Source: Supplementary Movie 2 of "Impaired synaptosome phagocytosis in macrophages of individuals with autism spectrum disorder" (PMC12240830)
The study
The authors grow macrophages from blood monocytes of adults with autism spectrum disorder (ASD) and typically developed (TD) adults, using GM-CSF or M-CSF to make two macrophage types. They add synaptosomes (purified synaptic material) from neurons derived from healthy-control human iPS cells and measure phagocytosis.

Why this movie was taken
It is one of the example recordings of the assay, here GM-CSF macrophages from one TD donor (TD19). Only the Texas Red filter channel is shown, in greyscale, as a single panel; by the paper's listing, Movie 1 should be the phase-contrast counterpart. Synaptosomes carry pHrodo Red, a dye that binds proteins non-specifically and fluoresces more strongly as its surroundings become more acidic, as in phagolysosomes. The macrophages themselves have no separate label. Widefield time-lapse, 20x objective, one image every 9 min for 90 min, starting immediately after synaptosomes were added (11 frames). A 10 µm scale is printed at lower left; no clock is printed.

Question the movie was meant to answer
Does pHrodo Red fluorescence in these macrophages change after synaptosomes are added, and if so when, where and in how many cells?

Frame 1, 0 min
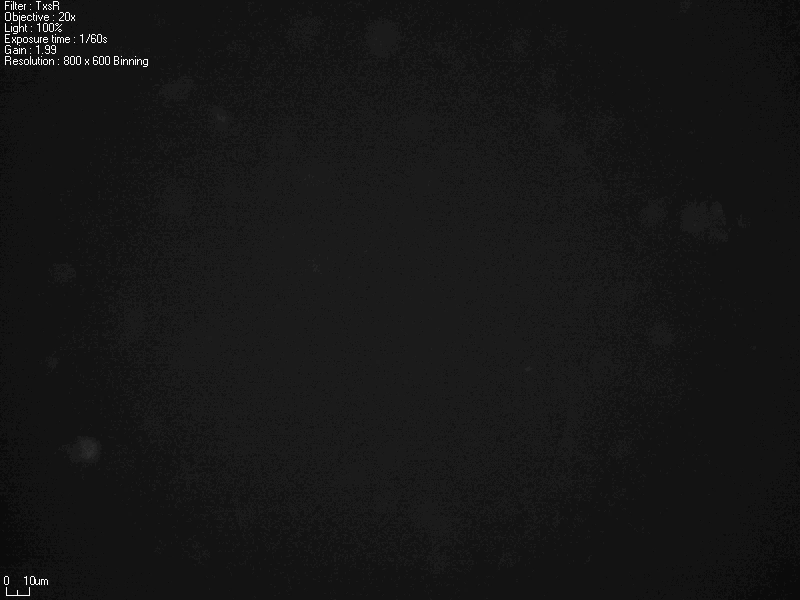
The system is a culture of human blood-monocyte-derived macrophages, matured in GM-CSF, that has just been given synaptosomes, the pinched-off and resealed fragments of neuronal synapses. In phagocytes generally, surface receptors recognise such particles through "eat-me" cues such as exposed phosphatidylserine or bound opsonins, and actin then drives the membrane around them. The sealed phagosome matures by fusing with endosomes and lysosomes, while the V-ATPase pumps protons into it, dropping its pH from near neutral to about 5 over minutes to tens of minutes. pHrodo Red on the synaptosomes therefore reports cargo reaching an acidic compartment; binding and engulfment before acidification should stay nearly dark.

At this moment the macrophages show no clear sign of acidified cargo. The field is almost dark, with no bright intracellular puncta. A few faint, hazy patches, several about the width of a rounded cell, are probably weak autofluorescence from cells or dim dye in unacidified synaptosome clumps; the brightest, shown in the close-up, is diffuse rather than vesicular. The occasional tiny specks could be free synaptosomes, but are too faint to identify. Because the macrophages are unlabelled, most cannot be seen or counted here, so this frame serves as the baseline for later signal.

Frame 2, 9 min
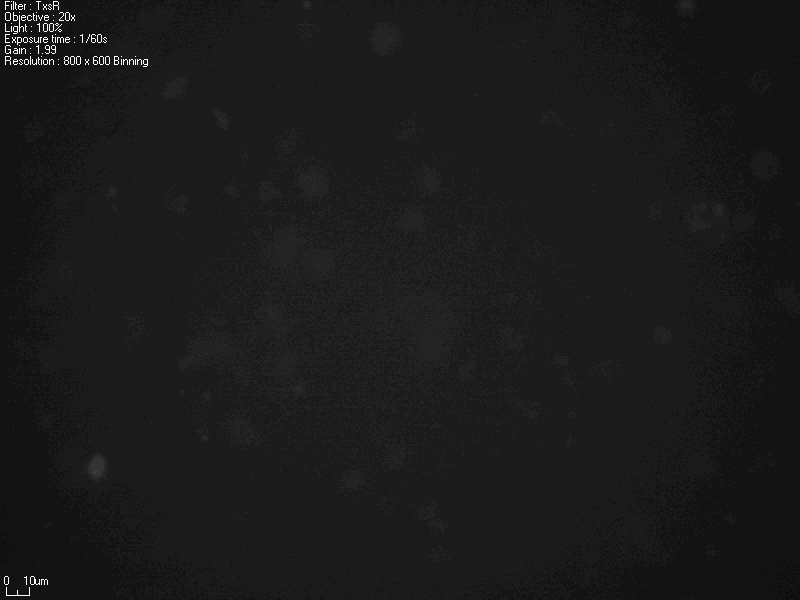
The macrophages are probably now gathering synaptosomes and perhaps beginning to acidify the first ones, but the evidence is weak. Faint pHrodo Red signal has appeared at a few dozen sites that were dark at baseline, some as broad as a cell and others only a few micrometres across. In the paired phase-contrast recording many of these sites coincide with cells already in place at time zero, so the cells have become visible rather than arrived.

None of the new sites holds a strong punctum, so little cargo has probably reached a strongly acidic phagolysosome; nine minutes is early for that. Sharper focus, which the phase-contrast pair also shows after time zero, and a slightly raised background contribute to such weak signal, as could weakly fluorescent synaptosomes settling onto cells. Near the right side, a hazy patch now looks like several small spots, but phase contrast shows a dark, motionless debris particle there, so these are not phagosomes. The brightest object from baseline has become more compact and shifted by about its own width. Because it was already visible at time zero, it is poor evidence of new uptake, and could be an autofluorescent cell or a loose clump.

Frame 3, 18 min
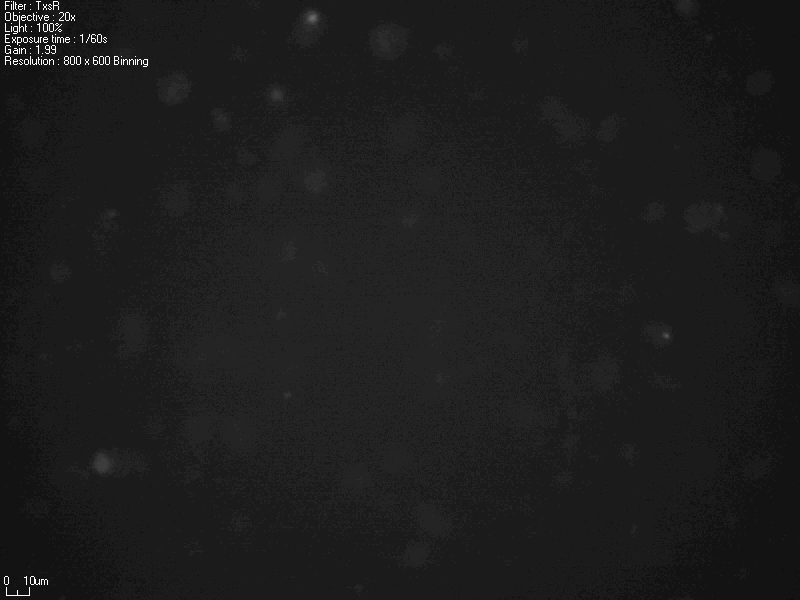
A few macrophages have probably now carried their first synaptosome cargo into acidifying phagosomes. Compact pHrodo Red spots stand out at about three places: two near the top of the field and one toward the right. The right-hand spot lies at the edge of a faint, cell-sized patch that was only diffuse at 9 min, and the brightest upper one sits within a similar haze; in the paired phase-contrast recording both lie just inside the outline of a rounded cell. That arrangement fits one or a few phagosomes acidifying ahead of the rest, as V-ATPase delivery and lysosome fusion differ between phagosomes. A bright clump stuck on top of the cell remains possible.

Most of the population still shows no strong acidification. In the centre, where the diffuse background has risen, several broad patches from 9 min have faded into it or shrunk to faint specks. The earlier count of a few dozen sites therefore probably overstated uptake, since focus and background contribute to such weak signals.

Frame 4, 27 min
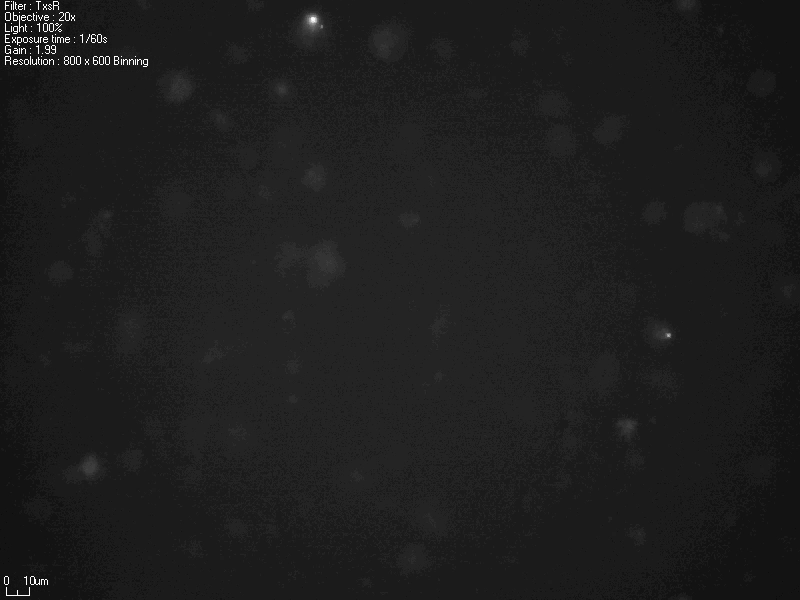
Two macrophages are probably acidifying cargo further, while most of the population has yet to show strong acidification. The brightest upper pHrodo Red spot and the one on the right have persisted in nearly the same places within their cell-sized hazes and at least doubled in peak brightness, the upper one now saturating the display. Such retention with rising signal fits synaptosomes held in phagosomes whose pH is falling as the V-ATPase pumps in protons, although sharper focus could add to the gain. A second, tiny spot now lies beside the upper one, perhaps another phagosome in the same cell. The second upper spot from 18 min has not brightened with them, so it is not clear evidence of a third acidifying cell.

An irregular patch has appeared in the lower right, and a broad haze roughly 15 µm across left of centre. In the paired phase-contrast recording each coincides with a coarse granular clump touching or overlying a macrophage, so they are probably bound clumps of synaptosomes or cell debris carrying weak dye, not yet acidified cargo. The bright baseline object on the lower left has shifted about 5 µm without clearly brightening, so it still gives no evidence of uptake.

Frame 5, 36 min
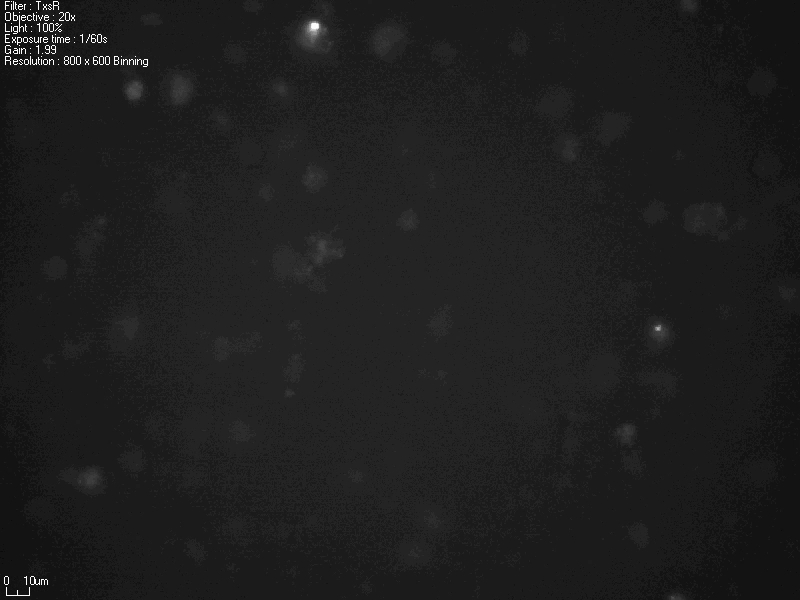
The macrophage on the right is probably drawing its acidified cargo inward. Its pHrodo Red spot sat at the edge of the cell-sized haze at 27 min and now lies near the middle, about 5 µm away, while the haze has hardly moved. In macrophages generally, dynein carries maturing phagosomes along microtubules toward the lysosome-rich cell centre. The move favours internal cargo over a clump stuck outside, although cell rotation or surface transport could look similar. The spot itself is not clearly brighter. The upper cell keeps its bright spot, now slightly larger, but its tiny neighbour is no longer separate and may have merged or left focus.

Left of centre, the broad haze has become an irregular, lumpy patch beside a smoother round one, perhaps a macrophage handling several synaptosome clumps. A compact body about 9 µm wide has appeared at upper left without an obvious precursor; lacking puncta, it could be a cell or clump that drifted in. Strong punctate signal thus remains confined to two clear cells, with another possible spot cut off at the lower border.

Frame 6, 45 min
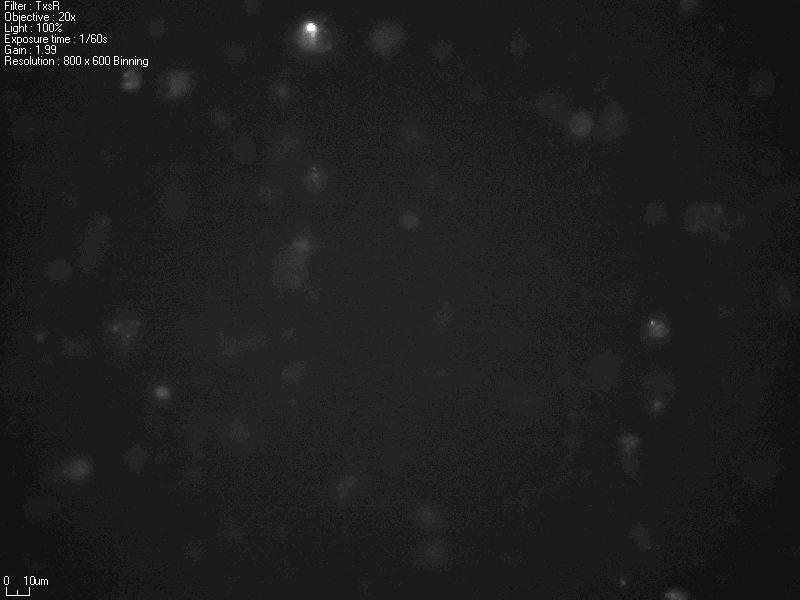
More macrophages are probably now bringing synaptosome cargo into acidic phagosomes, so the response is spreading beyond the two early cells. On the left, a cell-sized haze that was smooth at 36 min now holds about three tiny pHrodo Red puncta, as expected if several small phagosomes acidify separately within one cell. Faint spots have also appeared in a haze above centre and near the margin of a rounded cell below the bright right-hand one. Nearby hazes remain smooth, so a general focus change is an unlikely full explanation, though cells at different heights could still sharpen selectively.

The right-hand cell now glows more broadly and unevenly, perhaps as further cargo acidifies. Its brightest spot is off-centre again, so the inward transport I proposed at 36 min is not supported as a sustained movement. The upper cell keeps its strong signal. The compact upper-left body that arrived at 36 min now resolves into about three bright spots; in the paired phase-contrast recording it is a small granular body, probably a clump of cargo or debris. Another compact body about 7 µm wide has appeared at lower left, where phase contrast shows a small dark sphere arriving, too small to be a typical macrophage here. Most hazes still lack puncta.

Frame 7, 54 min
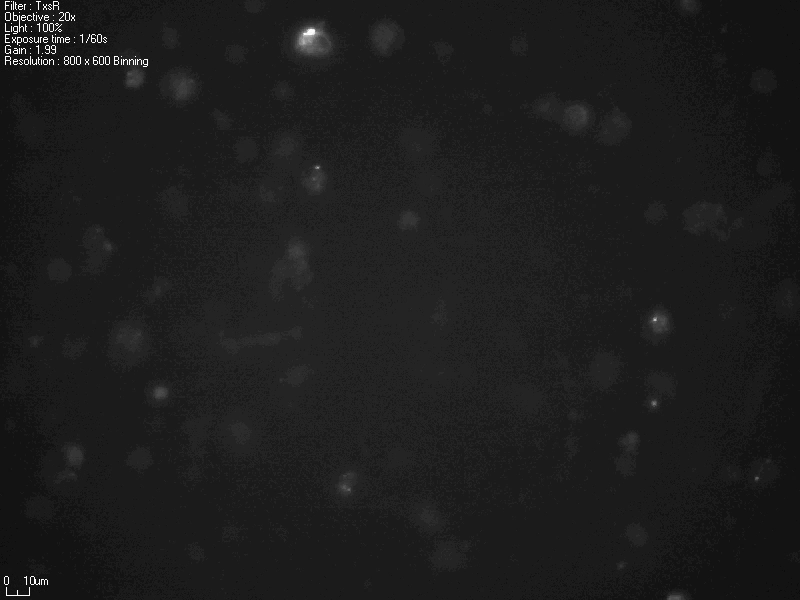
More macrophages are probably acidifying synaptosome cargo, and the upper cell is filling further. Its pHrodo Red signal has spread from one dominant spot into an irregular bright cluster, with a glow curving around a darker region about 5 µm wide. This fits several acidic phagosomes crowded beside the nucleus or a large vacuole, though neither is labelled.

Sharp puncta now stand out in the cell above centre, in one below the bright right-hand cell, in one at lower centre, and in a lower-right cell that was barely visible at 45 min. About six cells thus carry distinct puncta, most still only one or a few, consistent with staggered uptake and phagosome maturation.

In the left-hand cell the three puncta have dimmed and blurred into a mottled haze, but the cell's total signal has hardly changed. Its cargo is therefore probably still there, slightly out of focus. Left of centre, a faint elongated body now spans roughly 35 µm, perhaps a macrophage stretching toward a small neighbouring patch. Many hazes remain smooth.

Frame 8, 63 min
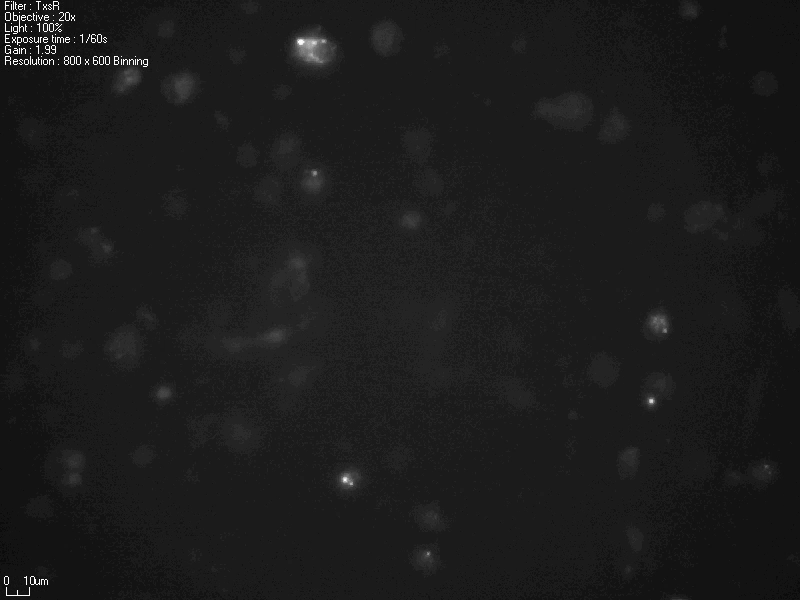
Macrophages that had already taken up synaptosomes are probably acidifying more of their cargo, with individual phagosomes now easier to tell apart. The upper cell's pHrodo Red cluster has resolved into several puncta along one edge and around its interior, and the right-hand cell, dominated by one spot at 54 min, now holds several. The lower-centre cell has brightened most, its total signal about tripling, and the spot below the right-hand cell has also brightened clearly. The lower-right cell keeps its puncta at similar peak brightness while its haze grows. The small sphere that arrived at lower left by 45 min has not brightened, so a uniform gain in focus or brightness is unlikely, though cells at different heights could still sharpen selectively.

Another cell near the lower border now shows a punctum; it may be the smooth haze that lay about 10 µm away. That makes about seven cells with distinct puncta, still a minority of the visible hazes. In the cell above centre, the main spot now lies within the haze rather than at its edge, perhaps through engulfment or inward transport.

The elongated body left of centre has gained a brighter swelling without puncta, probably a thicker cell body, which supports a stretched macrophage.

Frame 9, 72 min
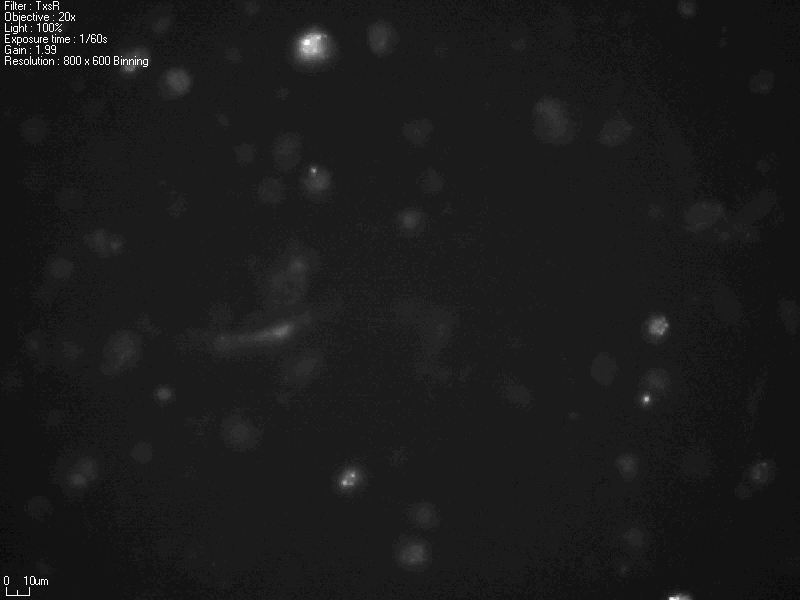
The macrophages already carrying acidified synaptosomes are probably adding to that load, and new sites of strong signal are still appearing. The lower-centre cell has gone from two pHrodo Red puncta to about four, and the right-hand cell keeps its cluster and is brighter overall. The upper cell's puncta, spread along one edge at 63 min, now blend into a larger bright mass, perhaps phagosomes gathering or fusing, though cell rounding or a focus shift could look similar.

The cell near the lower border has lost its sharp punctum, but its total signal has about doubled, so its cargo is probably blurred rather than gone. A cell cut off at the border, where signal has shown since 36 min, is suddenly very bright; it may have acidified cargo or moved further into view. At upper left the compact granular body has shifted onto a flat spread cell and brightened, as expected if that macrophage has captured it. About nine cells now carry distinct puncta or clusters. In the cell above centre, the spot sits at the edge again, so the engulfment or inward transport I suggested at 63 min is not supported.

The elongated cell has about doubled in signal without clear puncta, which could be cargo too fine to resolve, a thicker shape or better focus. At upper right, an apparently tapered cell has rounded; paired phase contrast shows a granular cell with a refractile round body moving against it, so the taper was two bodies side by side, not a leading protrusion.

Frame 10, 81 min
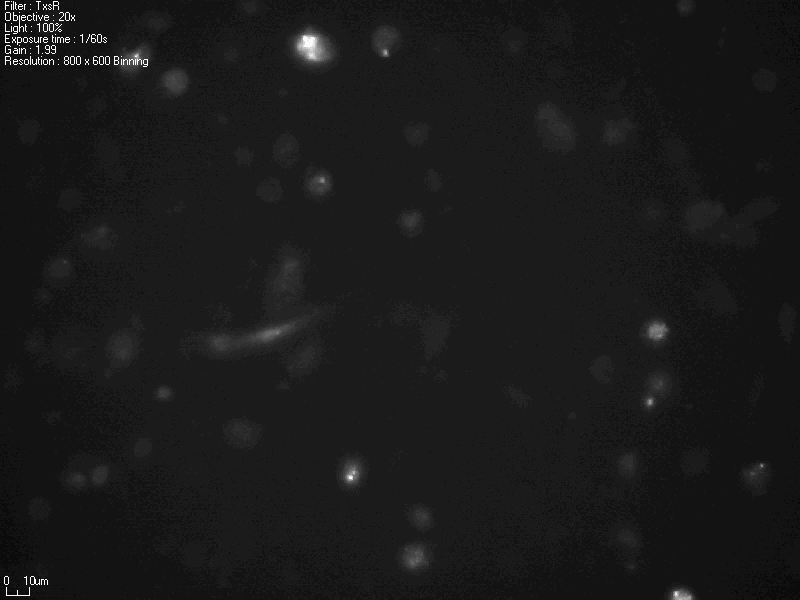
Macrophages are still joining the response. The smooth cell beside the bright upper cell now carries a sharp pHrodo Red punctum at its edge, as expected if its first large phagosome has acidified, although a clump on its surface remains possible. A smooth round cell on the left shows a first, tiny punctum. The lower-right cell's puncta have about doubled in peak brightness, and the cell near the lower border is brighter and distinctly granular. About eleven cells now carry distinct puncta or clusters, still a minority of the visible hazes.

The early responders retain their cargo. The upper cell's bright mass has grown further, with its core saturating the display. In the right-hand and lower-centre cells, several separate puncta now form tighter bright groups, perhaps phagosomes clustering or fusing, though focus or rotation could blend them. The body captured at upper left has brightened again.

The elongated macrophage has a rounder swelling at one end and a possible tiny punctum in its brightest region. This hints at acidified cargo, but most of its signal remains smooth.

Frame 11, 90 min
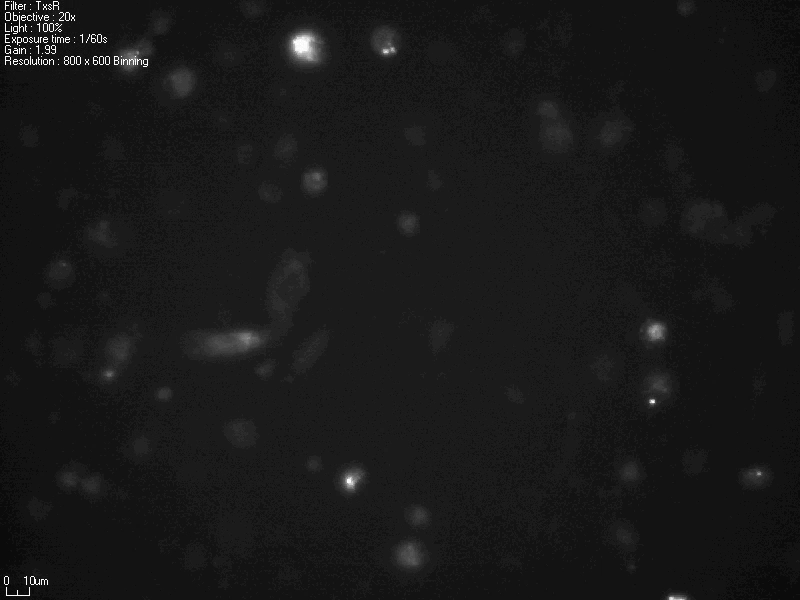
Macrophages that had begun acidifying synaptosomes are still adding to that load at the end of the recording, with little sign of a plateau. The cell beside the bright upper one has gone from one pHrodo Red punctum to two or three along the same edge, supporting its recent entry into the response. The spot below the right-hand cell is sharper and brighter, and the interior of its cell now glows with further small spots. A compact spot has appeared at the lower edge of the left-hand cell that held three puncta at 45 min, perhaps newly acidified cargo or a clump arriving at its surface.

The elongated macrophage has shortened by about a quarter to a third, to roughly 35 µm, and thickened, probably by retracting a process through actomyosin contraction. In the paired phase-contrast recording the granular clump at its tip moves back with it. Its total signal has risen by about a fifth, but its possible punctum has blurred into a broader bright patch, so acidified cargo there remains unproven.

The lower-border cell looks smoother but has kept all its signal, whereas the spot in the cell above centre has dimmed, perhaps by leaving focus. Distinct puncta or clusters are present in about twelve cells, a minority, with strong early responders and staggered later ones.

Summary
Macrophages engulf synaptosomes into phagosomes, which generally acidify through V-ATPase activity and fusion with endosomes and lysosomes; pHrodo Red brightens as pH falls. At 0 min the field was nearly dark, with only faint hazes. By 18 min compact spots had appeared, and by 27 min two cells held bright, persistent ones, probably the first strongly acidified cargo. From 45 to 54 min puncta appeared in further cells, reaching about six, while the two early responders accumulated more signal. By 72 min those two and a lower-centre cell held clusters, as expected if several phagosomes acidify within one cell, and about nine cells carried distinct signal. A neighbour of the upper cell gained its first punctum at 81 min and had two or three by 90 min, when about twelve cells carried puncta or clusters. Some puncta blurred, but cells such as the left-hand and lower-border ones kept their total signal, so focus probably explains that. Sustained inward transport of cargo was not supported.

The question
Yes: pHrodo Red fluorescence rises, but the movie answers the question only partly. Compact signal first appears at 18 min, is clear in two cells at 27 min, spreads at 45–54 min, and the summed signal is still increasing at 90 min. The diffuse background falls after 36 min and a small sphere that arrived by 45 min fades steadily, so brighter illumination does not explain the rise. Signal concentrates in puncta and clusters that, in the paired phase-contrast recording (Movie 1), lie within or at the margins of cells. About twelve cells show it at the end, a minority of the cell-sized bodies visible there; without a macrophage label the exact fraction is unknown. The 0, 27, 45, 72 and 90 min frames show this best. M-CSF macrophages from the same donor (Movie 4, same exposure and gain) end with about four times the summed signal, though this compares single fields. Internalisation is inferred; one donor without an uptake-blocked control cannot establish the mechanism or a group difference. Cytochalasin D and bafilomycin are the usual controls for uptake and acidification (PMC12274743).

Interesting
First, a few macrophages accumulated many puncta while most hazes stayed smooth. This could reflect different phagocytic capacity, acidification speed or local synaptosome supply. The unevenness is clear, its cause is not; a membrane label, an acid-independent synaptosome label and bafilomycin would separate these.

Second, the spot below the right-hand cell brightened while staying near the edge of its haze from 45 to 90 min. Phase contrast places it at the lower margin of one large rounded cell, so it is probably a peripheral phagosome acidifying without moving to the cell centre, or a clump on the surface, and less likely a separate small cell. I am unsure which; confocal imaging with membrane and LAMP1 labels, plus a surface quench, would tell.

Third, the elongated body left of centre brightened steadily, then shortened by about a quarter to a third and thickened by 90 min. Phase contrast shows a stretched cell whose tip touches a granular clump that moves back with it, as if the macrophage were pulling in cargo. The shape change is clear, its link to uptake speculative; no-synaptosome controls and myosin inhibition would test it.

